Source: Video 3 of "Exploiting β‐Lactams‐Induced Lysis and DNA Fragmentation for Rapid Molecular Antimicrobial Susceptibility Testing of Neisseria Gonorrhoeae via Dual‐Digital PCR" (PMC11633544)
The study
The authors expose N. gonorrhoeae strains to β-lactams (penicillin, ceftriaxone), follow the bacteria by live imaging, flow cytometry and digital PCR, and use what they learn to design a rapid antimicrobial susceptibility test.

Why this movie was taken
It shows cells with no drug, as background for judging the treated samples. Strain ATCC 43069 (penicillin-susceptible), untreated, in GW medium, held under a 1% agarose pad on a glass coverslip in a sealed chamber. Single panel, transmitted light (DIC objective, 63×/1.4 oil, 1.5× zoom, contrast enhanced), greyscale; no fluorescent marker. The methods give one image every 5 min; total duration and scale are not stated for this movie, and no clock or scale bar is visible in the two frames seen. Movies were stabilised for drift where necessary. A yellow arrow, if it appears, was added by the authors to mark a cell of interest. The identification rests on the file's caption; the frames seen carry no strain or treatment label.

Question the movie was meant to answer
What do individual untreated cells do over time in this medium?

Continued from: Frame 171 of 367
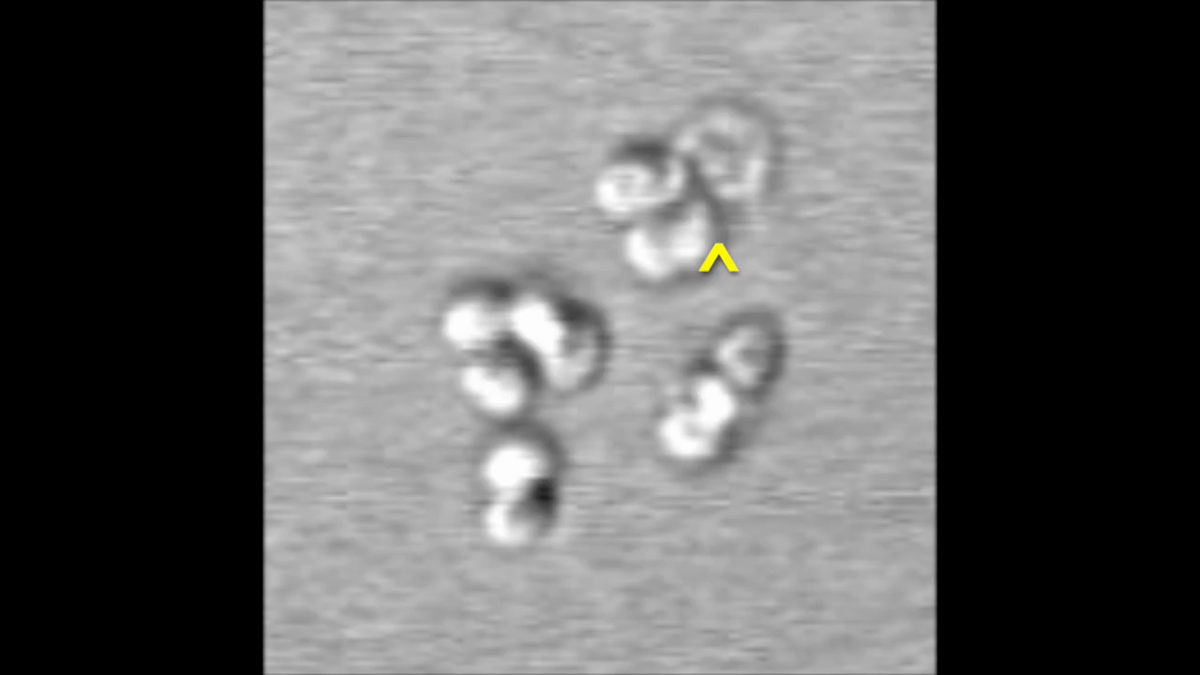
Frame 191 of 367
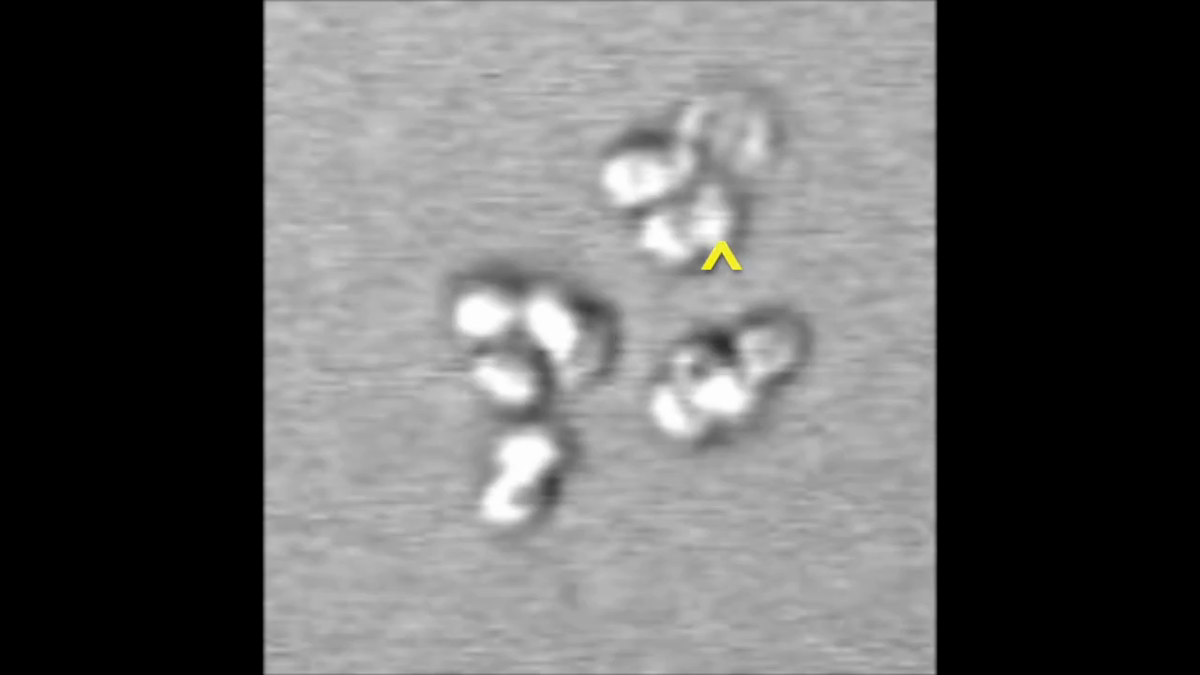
The right-hand pair's lower daughter is making more than two compartments. Its two dense lobes swing round while a paler, ring-like body becomes distinct on the side facing the cleft, faintly suggested earlier and clear only late in the interval. A further cell from a perpendicular division, partly out of the plane of the others, would produce this; envelope bulging where the wall has weakened, or tilt exposing a hidden part, is less favoured because the dense lobes stay dense and the whole group enlarges. Its upper sister remains broad and grey but has not emptied, so it is holding its envelope.

The arrowed ghost fades and its lower rim becomes indistinct, probably through focus, though residual contents and envelope dispersing would look similar. Beside it, the adjoining pair's lower daughter shows a clearer notch between two dense lobes, possibly early septation, so lysis next door has not visibly damaged it. The tetrad's pale member stays pale without collapsing, and no second cell has lysed.

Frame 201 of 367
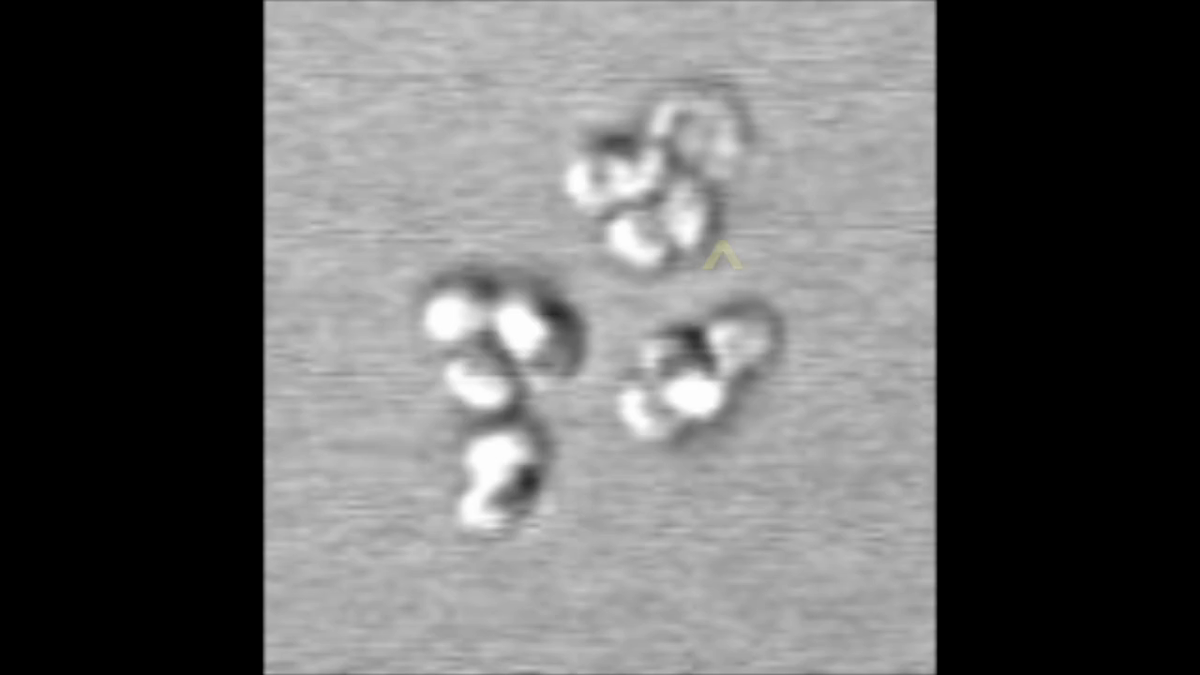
The emptied gonococcus still has an envelope sac: its rim is again nearly continuous around a pale interior, so the fading seen before was reversible and probably a focus effect. An outer membrane with remnants of wall could persist this way after the cytoplasm has leaked out.

Both daughters of the adjoining pair now look two-lobed. The upper one changes from a compact body to lobes around a dark pit, and the lower one's notch becomes a clearer cleft. Matching clefts in sisters fit the next round of septation, roughly in step. The lysed cell also looked lobed before it rounded up, however, so uneven cytoplasm remains possible.

In the other groups, dense bodies sit beside darker, flatter areas, notably in the tetrad's pale member, the lower pair and the right-hand pair's lower daughter, where the ring-like body loses definition. These areas mostly lie on the same side of different cells, so DIC shading and cells at other depths explain them better than cytoplasm condensing within loosened envelopes. No second cell has lysed.

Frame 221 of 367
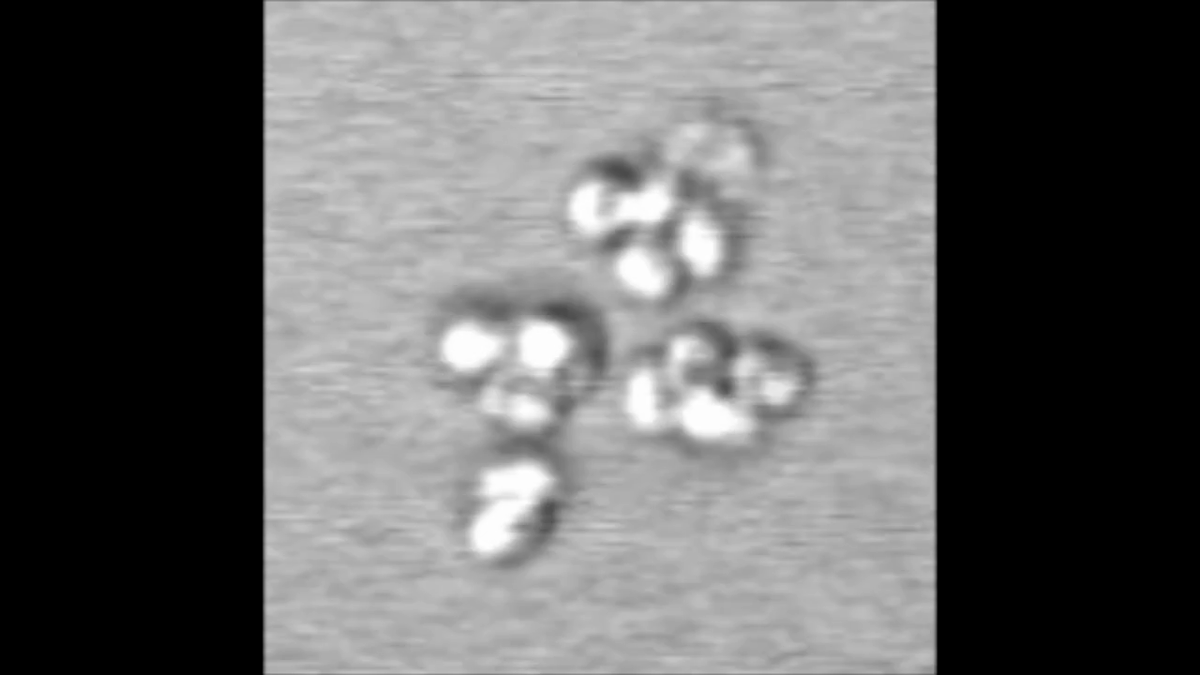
The gonococci are dividing again in several groups. The lower daughter beside the emptied sac resolves from two lobes around a cleft into two dense, rounded bodies with a clear gap over the two steps. Its sister stays dumbbell-shaped, with a bridge between its lobes. This strengthens the second-round septation reading, so wall synthesis and splitting probably remain coordinated here, despite contact with a lysed cell. In the right-hand group, the once broad, grey upper daughter now shows two dense patches, one at each end, and the ring-like body is rounder and better defined, so that group is approaching five or six compartments.

In the tetrad, the member nearest the lower pair dims progressively, from a dense oval to a marginal crescent and then a small patch in a greyish body. Its neighbours stay dense, so leakage is possible, but tilt or a new septum would also fit, and no rupture is visible.

The emptied sac's rim weakens again, perhaps through focus. No second lysis is confirmed.

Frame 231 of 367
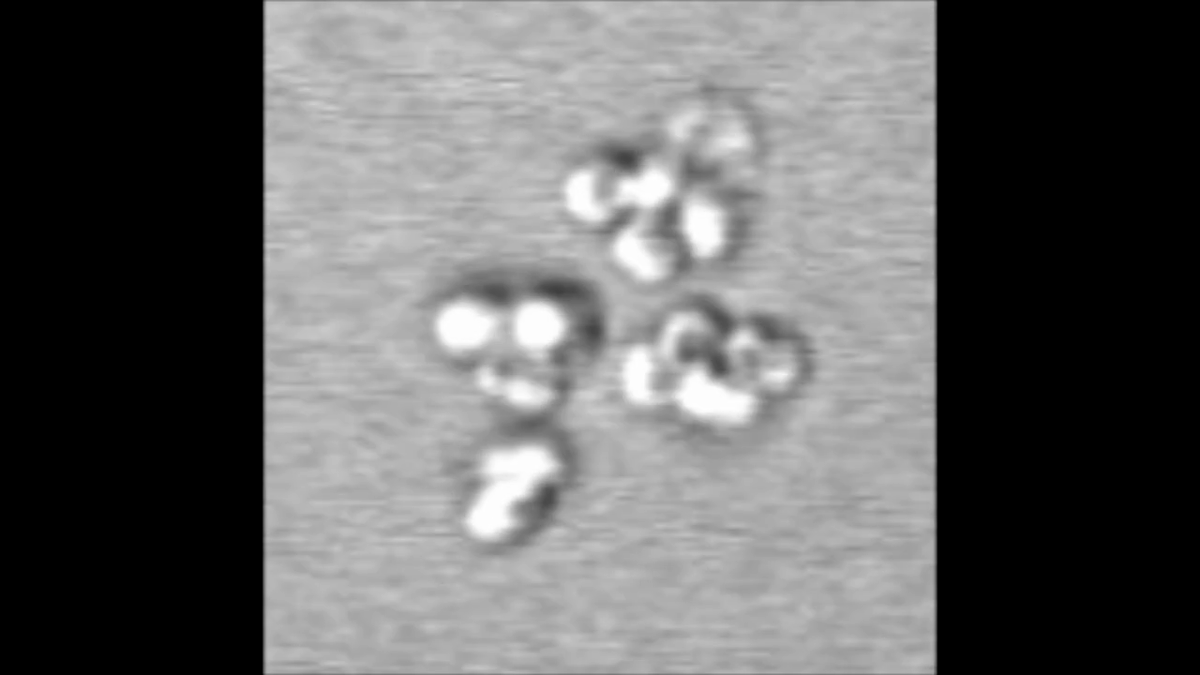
The right-hand group is continuing to subdivide, and none of its members has lysed. In a single step its upper daughter's two dense patches spread into two rounded bodies, one nearer the ring-like body and one at the far end, as a new septum between them would produce. The ring-like body changes from pale contents around a pit to a thin arc around a darker centre. Thinning cytoplasm inside a weakened wall could look like that, but so could a cell lying slightly above or below its neighbours. The dense lobes alongside lengthen into a bar and remain strong, which suggests separate compartments that are still growing.

The tetrad's dim member does not fade further. Its contents now lie as an uneven band along one margin, so steady leakage is less likely than I suggested, and its neighbours stay dense.

Beside the emptied sac, the upper daughter's bridge narrows and one lobe becomes crescent-shaped, consistent with continuing septation. The lower daughter's two bodies remain separate, though one now has a greyer flank. The sac's rim sharpens again, so it still persists.

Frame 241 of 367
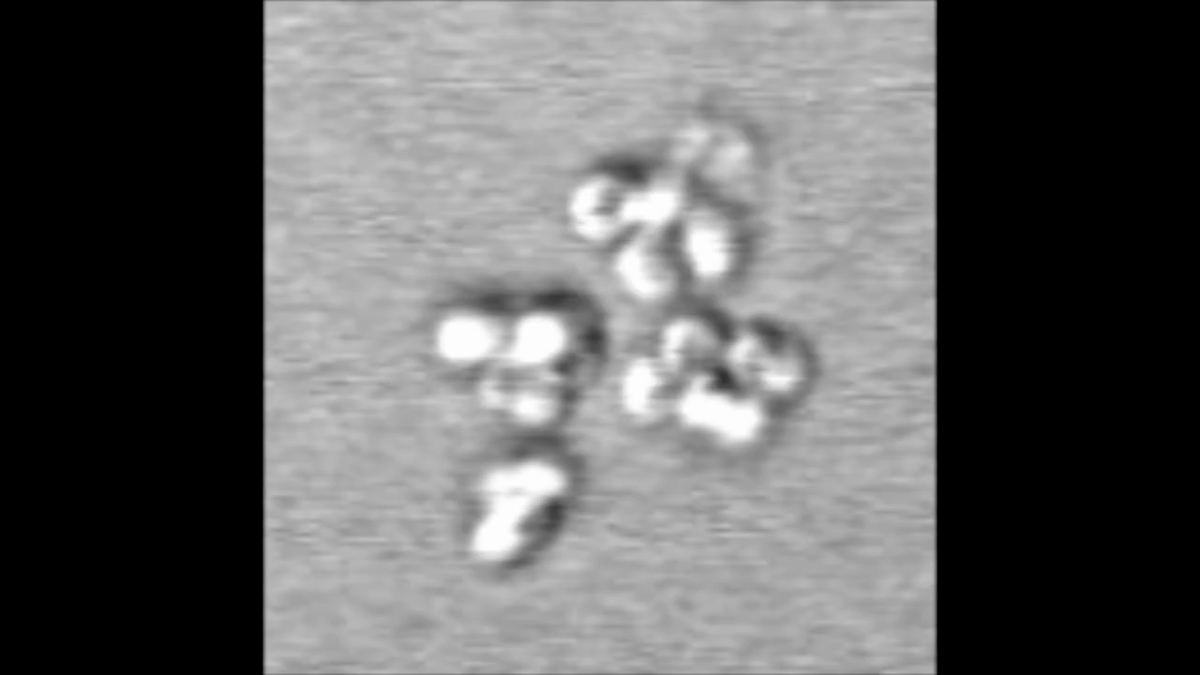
The right-hand group holds its contents and its compartments become easier to tell apart. The ring-like body's dark centre fills back to mid-grey behind a dense margin, and the former upper daughter again shows two distinct dense patches inside a complete rim. Cytoplasm that had leaked out would not be expected to return this quickly, so tilt, focus or contents shifting within a closed envelope fits better than thinning. The rise in the group's spread suggests its walls are still being extended.

In the tetrad, the dim member's marginal band resolves into a small spot and a larger, rounder one, either uneven condensation or a further division, while its neighbours stay dense. Beside the emptied sac, the upper daughter's crescent-shaped lobe closes around a small pit and the bridge to its partner looks broader, so septation has not visibly advanced. The sac itself fades again, as it has done reversibly before. No second cell has lysed.

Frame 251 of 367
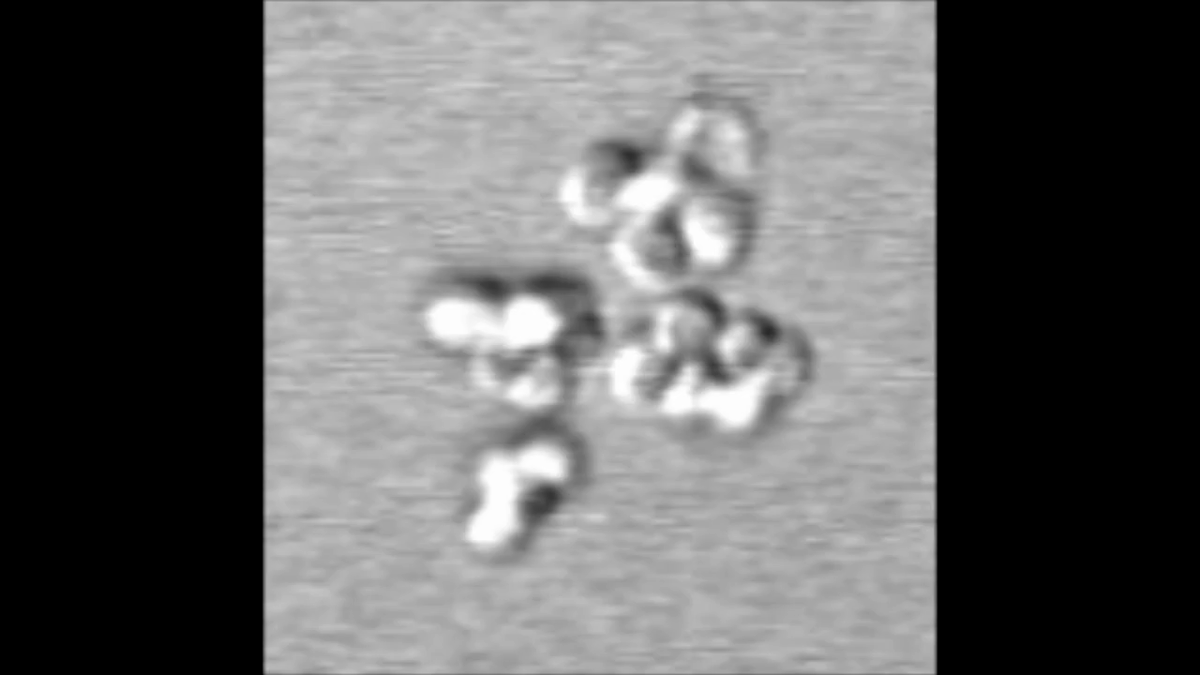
The gonococci broaden in one step, and growth seems a better explanation than widespread failure. Beside the emptied sac, one of the lower daughter's two bodies turns from a dense oval into a broad grey body with a bright crescent along one side, and a crescent-shaped lobe of its sister opens onto a wider grey interior. In the right-hand group, one dense lobe does the same. This recalls the arrowed cell before it emptied, so loosened walls or thinned cytoplasm cannot be excluded.

The bright crescents lie on the same side of different cells, however, as DIC shading gives a broad, flattened cell, and the sac's rim sharpens in the same step, which points to a focus shift. The total area covered by cells also rises by about a tenth, partly because gaps between groups are closing. The tetrad's two densest bodies stay compact. The right-hand group's remaining dense lobes and the lower pair's upper end show deeper notches, compatible with septation or uneven contents. No second lysis is visible.

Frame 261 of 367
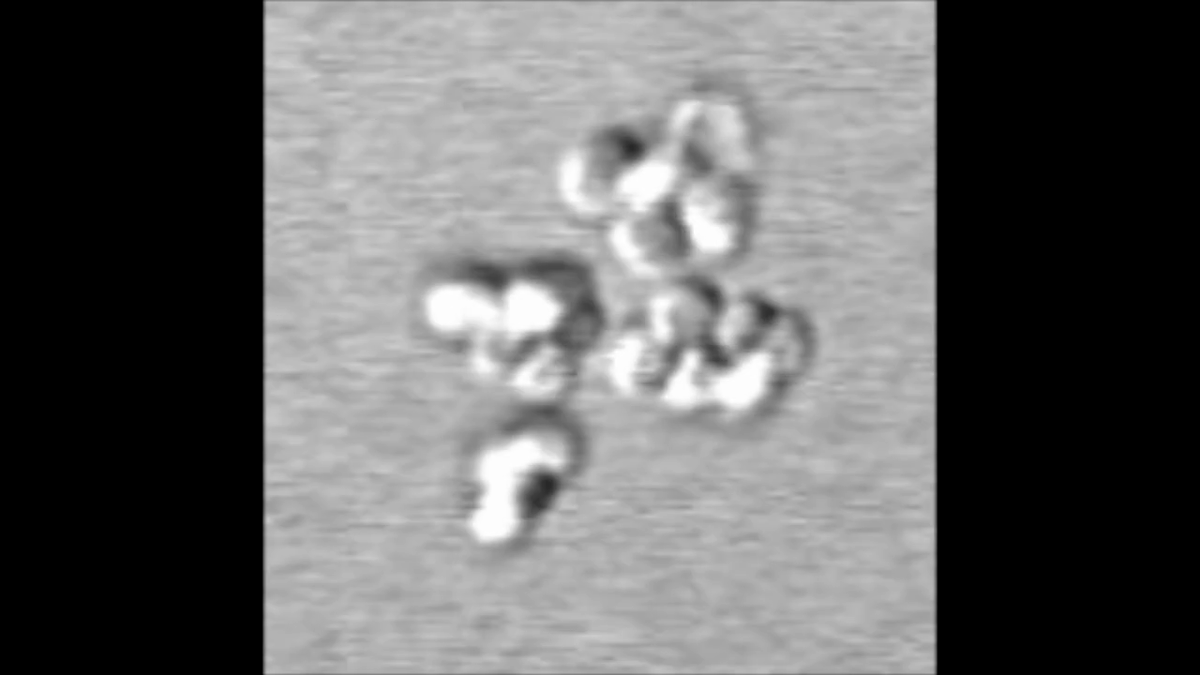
The gonococci largely keep the state they reached in the last step. Beside the emptied sac, the lower daughter's grey body keeps its crescent along one margin, and so does the upper daughter's open lobe, although the sac's rim softens again. A passing focus shift therefore does not explain the crescents fully: these members are probably broader or tilted, and displaced or diluted cytoplasm inside a closed envelope remains possible. The lower daughter's other body now also has a greyer end, with its dense contents toward the opposite end, though tilt could do this.

In the lower pair, the notch at the upper end fills in and the two lobes merge into one continuous dense band, so uneven contents or tilt now explain it better than septation. The right-hand group's dense lobes stay distinct beside its pale, rimmed members, and the tetrad's two dense bodies remain compact. No second lysis is visible, and every envelope outside the sac is holding.

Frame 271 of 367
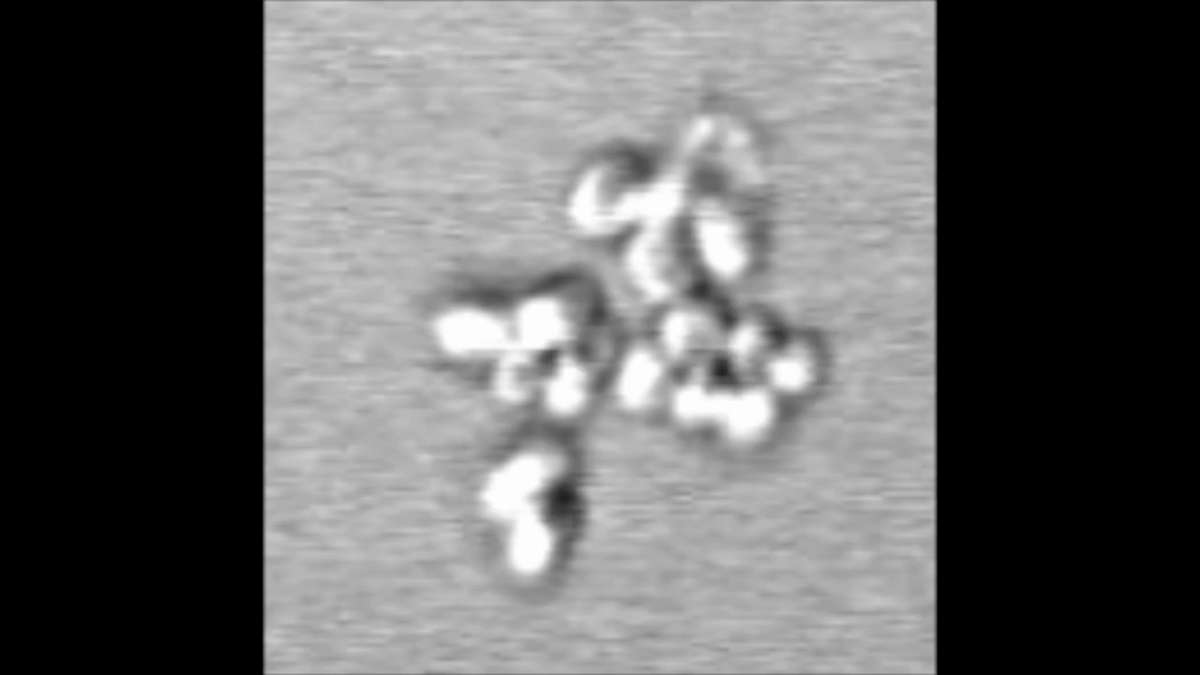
The gonococci are keeping their contents inside closed envelopes, and more of them now stand out as separate cells. In the right-hand group, the far, pale, rimmed member now holds a compact, bright body, and a mottled neighbour has become a solid oval, so about six bodies can be told apart around a dark gap where one pair began. The tetrad's dim member resolves into two, one of them dense and rounded. Leaked cytoplasm would not be expected to return like this, so tilt, focus and continuing division explain the earlier greying better than swelling.

Beside the emptied sac, the lower daughter's second body also loses its greyer end, but its partner and the upper daughter's open lobe keep their crescents. Those two remain the better candidates for displaced or diluted cytoplasm.

In the lower pair, one daughter swings relative to its sister and a sharper waist appears, as expected if a partly split septum leaves a flexible hinge. The sac remains pale and faintly outlined, and no second lysis is visible.

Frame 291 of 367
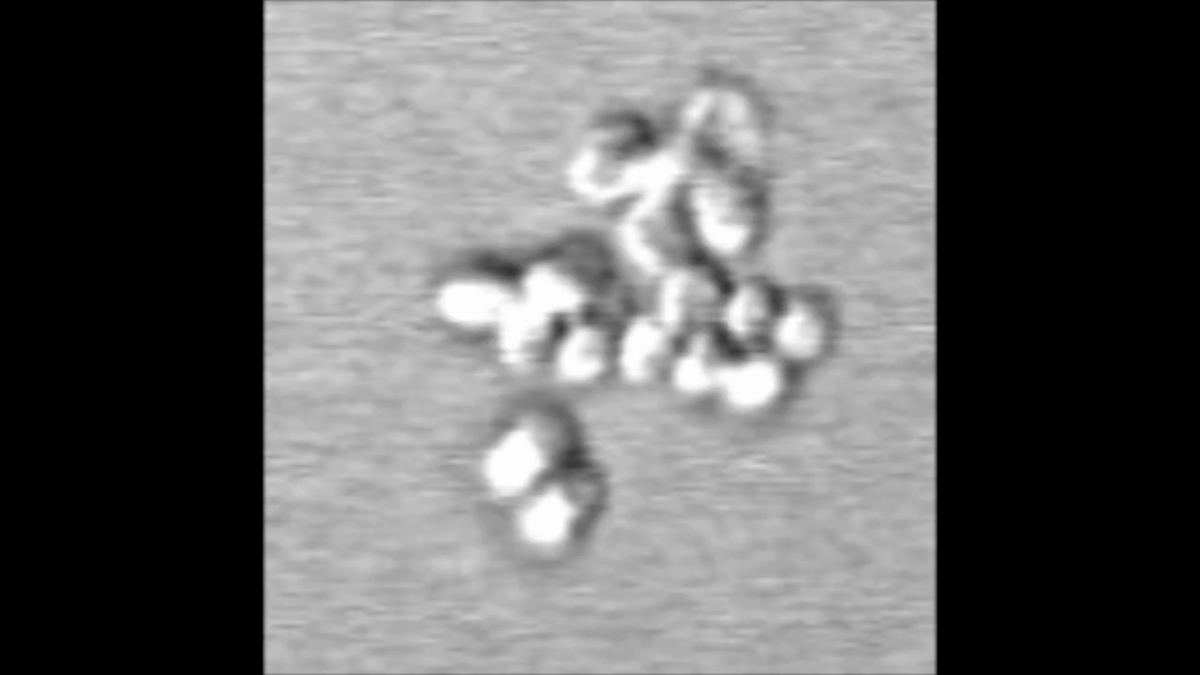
The lower pair pivots rather than separates. Its daughters lose their bent, end-to-end arrangement and become two compact ovals lying obliquely side by side with a clear cleft between them, mostly in the first step, and they keep that arrangement. Their centres are about as far apart as before, so a narrow remnant of septal wall probably still hinges them. A pale, rimmed flank now shows beside each dense body, so hidden sister compartments or loosened envelopes are possible.

Elsewhere the gonococci settle. The right-hand group keeps its separate, rounded, rimmed cells, supporting division into a small cluster more than general failure, and it now touches both the tetrad's group and the cells beside the sac. The total area covered by cells still creeps up, more slowly than before.

Beside the emptied sac, both crescents persist, and the lower daughter's second body greys again at one end, as it did reversibly before. The crescents mostly lie on the same side of different cells, as DIC shading would produce. The sac persists, and no second lysis is visible.

